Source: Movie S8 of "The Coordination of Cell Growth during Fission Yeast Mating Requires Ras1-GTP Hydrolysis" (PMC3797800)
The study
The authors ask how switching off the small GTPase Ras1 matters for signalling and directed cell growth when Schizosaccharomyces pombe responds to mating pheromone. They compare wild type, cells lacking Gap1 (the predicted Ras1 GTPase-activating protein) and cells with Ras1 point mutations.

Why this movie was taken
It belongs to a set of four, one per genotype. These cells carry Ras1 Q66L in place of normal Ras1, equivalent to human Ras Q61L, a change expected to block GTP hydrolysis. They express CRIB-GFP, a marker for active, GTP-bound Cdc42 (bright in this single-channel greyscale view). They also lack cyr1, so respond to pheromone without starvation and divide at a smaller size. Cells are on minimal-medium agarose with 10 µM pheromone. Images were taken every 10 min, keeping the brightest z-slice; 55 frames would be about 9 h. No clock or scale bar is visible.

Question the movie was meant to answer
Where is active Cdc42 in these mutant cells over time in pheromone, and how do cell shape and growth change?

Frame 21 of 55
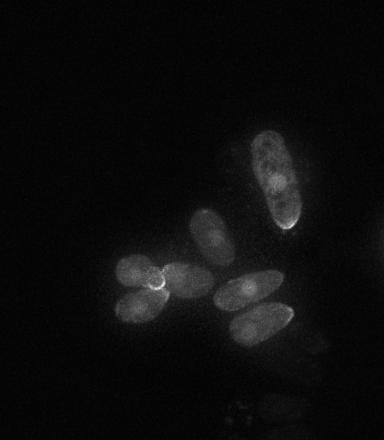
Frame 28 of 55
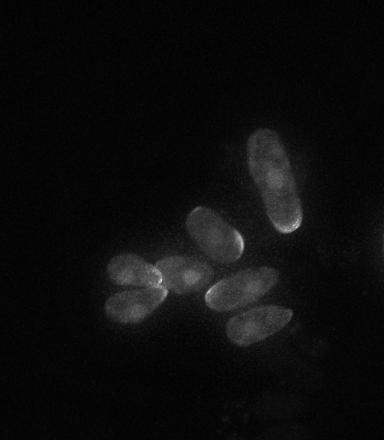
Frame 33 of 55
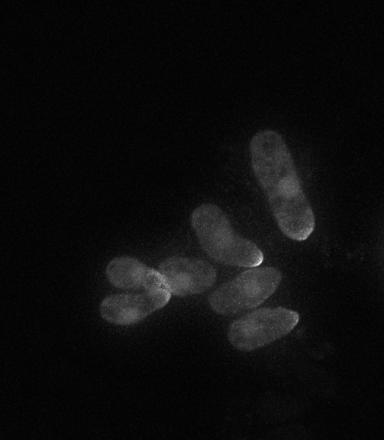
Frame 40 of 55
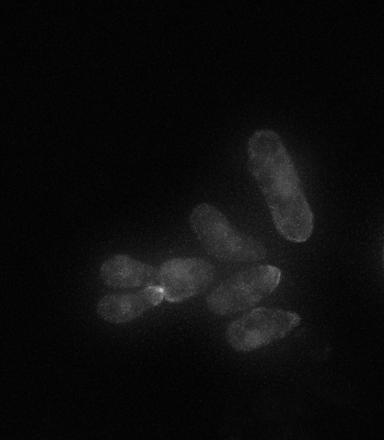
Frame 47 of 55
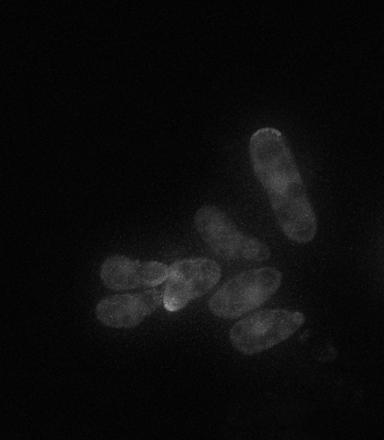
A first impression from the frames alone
A cell that had already grown a mating-like projection apparently divides its nucleus without making a septum. In the frames, this cell held a focused CRIB-GFP cap on its outgrowth (30-33). The cap faded and the opposite end lit up (34), and one bright nuclear signal stood near each end by frame 36. No medial band follows in the sampled frames. Earlier divisions in this movie ran cap loss, medial Cdc42, two separated nuclei, then a band. Pheromone is known to arrest fission yeast in G1, and this cell had been in pheromone for more than 5 h, so it was unlikely to be finishing an old cycle. Inference: growth toward a partner and mitotic entry are not mutually exclusive here, and the projection may have been abandoned because mitosis removes Cdc42 from tips. One cell only.

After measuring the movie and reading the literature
Nucleus divides in mating-shaped cells, cell does not
In fission yeast with over-active Ras1, three cells (and probably a fourth) that had long been growing a mating-type projection divided their nucleus without building a complete dividing wall, and in all of them the two nuclei drew back together.

Fission yeast exposed to pheromone normally stop in G1 and grow a mating projection, so a projecting cell should not be dividing its nucleus. One cell in Movie S8 does appear to do so.

Its outgrowth carries a strong active-Cdc42 cap until frame 33. The cap fades at 34, CRIB-GFP lies in patches at the cell middle at 35, and two nuclear bodies are 47 px apart at 36. At 37-39 they are back together, 18-21 px apart. Two early divisions in this movie show a band across 0.89-1.00 of the cell width one frame after nuclear separation; this cell shows none, nor a cleft by frame 55, although it is dim from frame 40. The simplest reading is nuclear division with failed cytokinesis. The return of the nuclei, which the first reader did not mention, argues against an unseen septum.

It repeats. In S6 (gap1-delete) a cell with a long projection separates its nuclei by 52 px and brings them together within about 30 min. In S7 a polarised cell does the same and leaves a one-sided stub spanning at most a third of its width; a second S7 cell is probable. So 3 clear and 1 probable of 4 late mitoses in projecting mutant cells lacked a completed septum.

Evidence against a broad rule: two mutant cells with strong tip caps that divided earlier, at about 3-4 h, made complete septa. A polarity cap alone is therefore not enough. The failures are later, in cells with longer projections, when many mutant cells are dying (Fig 5D), so time, shape and ill health are confounded. The S6 cell may separate very late. No projecting wild-type cell was seen entering mitosis; the one late wild-type division, in a barely projecting cell, was normal. Ras1 dependence is untested.

The first reader's observation holds. Its interpretation holds in part: projection and mitosis can occur in one cell. Escape from G1 arrest is not shown, since the cell had not divided since frame 1 and may have been in G2. That mitosis removed the cap is order, not cause.

The paper uses these movies for Cdc42 scanning; Fig 9 skips these times and labels this movie's cells G17V, not Q66L. The paper carries an Expression of Concern on Figs 6-8. The nearest result opened is failed cytokinesis in pheromone-treated Cpc2-overexpressing cells. What is left as new is the time-resolved nuclear division and return without a completed septum in Ras1-hyperactive cells. Histone and ring markers, and projecting wild-type cells, would decide the cause.

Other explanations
1. One nucleus plus a vacuole or nucleolar fragment (about 0.05). Against: two similar bodies at opposite ends straight after medial CRIB-GFP, order repeated in two other clear cells. For: no histone marker.
2. Septum in another z-slice, or a partial septum (about 0.07 for a full one). Against: normal septa span 0.89-1.00 of the width, and the nuclei meet where a septum would lie. For: S7 top-right has a real one-sided stub; S8 dims from f40.
3. Delayed cytokinesis (about 0.1). For: S6 top cell shows a dark medial gap at f94-98, perhaps late separation or compression. Against: none in the focal cell for 190 min.
4. Sickness or photodamage (about 0.25 as a contributor). For: failures are the later mitoses, S7 top-right becomes vacuolated, and Fig 5D gives over 75% dead mutant cells by 6 h at 10 uM. Against: two-step nuclear separation and return is orderly.
5. Later nuclear fusion or a meiosis-like division: cannot be tested.
6. First reader's claim that mitosis caused the projection to be abandoned: order fits, but caps already wandered before mitosis (f20-28); cause not shown.

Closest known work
PMC3701009 (opened by passage), nearest: same laboratory, cyr1-delete, 10 uM pheromone. Cells overexpressing Cpc2 make conjugation tubes, then multiple tips and 'failure to undergo cytokinesis', with extra septa. Same: pheromone-shaped cells fail to divide. New here: Ras1-hyperactive cells, nuclear division followed in time, no completed septum, nuclei returning together.
PMC13108886 (opened by passage): ras1.G17V prolongs Cdc42 activation in mating; no hits describing mitosis or septation failure.
PMC9394524 (abstract opening only): budding yeast RGS phosphorylation promotes completing cytokinesis before pheromone-induced growth; different organism.
PMC9340479 (abstract only): mitosis uncoupled from cytokinesis after metaphase arrest, no pheromone.

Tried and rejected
The wider claim that any cell polarising before its first division fails cytokinesis: rejected by S6 left and S7 left cells. Watershed tracking and misplaced reference axes: not used. S4 DIC: nuclei not visible. S5 wild type: small, little-projected cell divides late with a full band (f70) and two halves (f76); faint and not a matched control. Six searches gave no report of a mating-shaped S. pombe cell dividing its nucleus without septation; abstracts only, so not exhaustive.

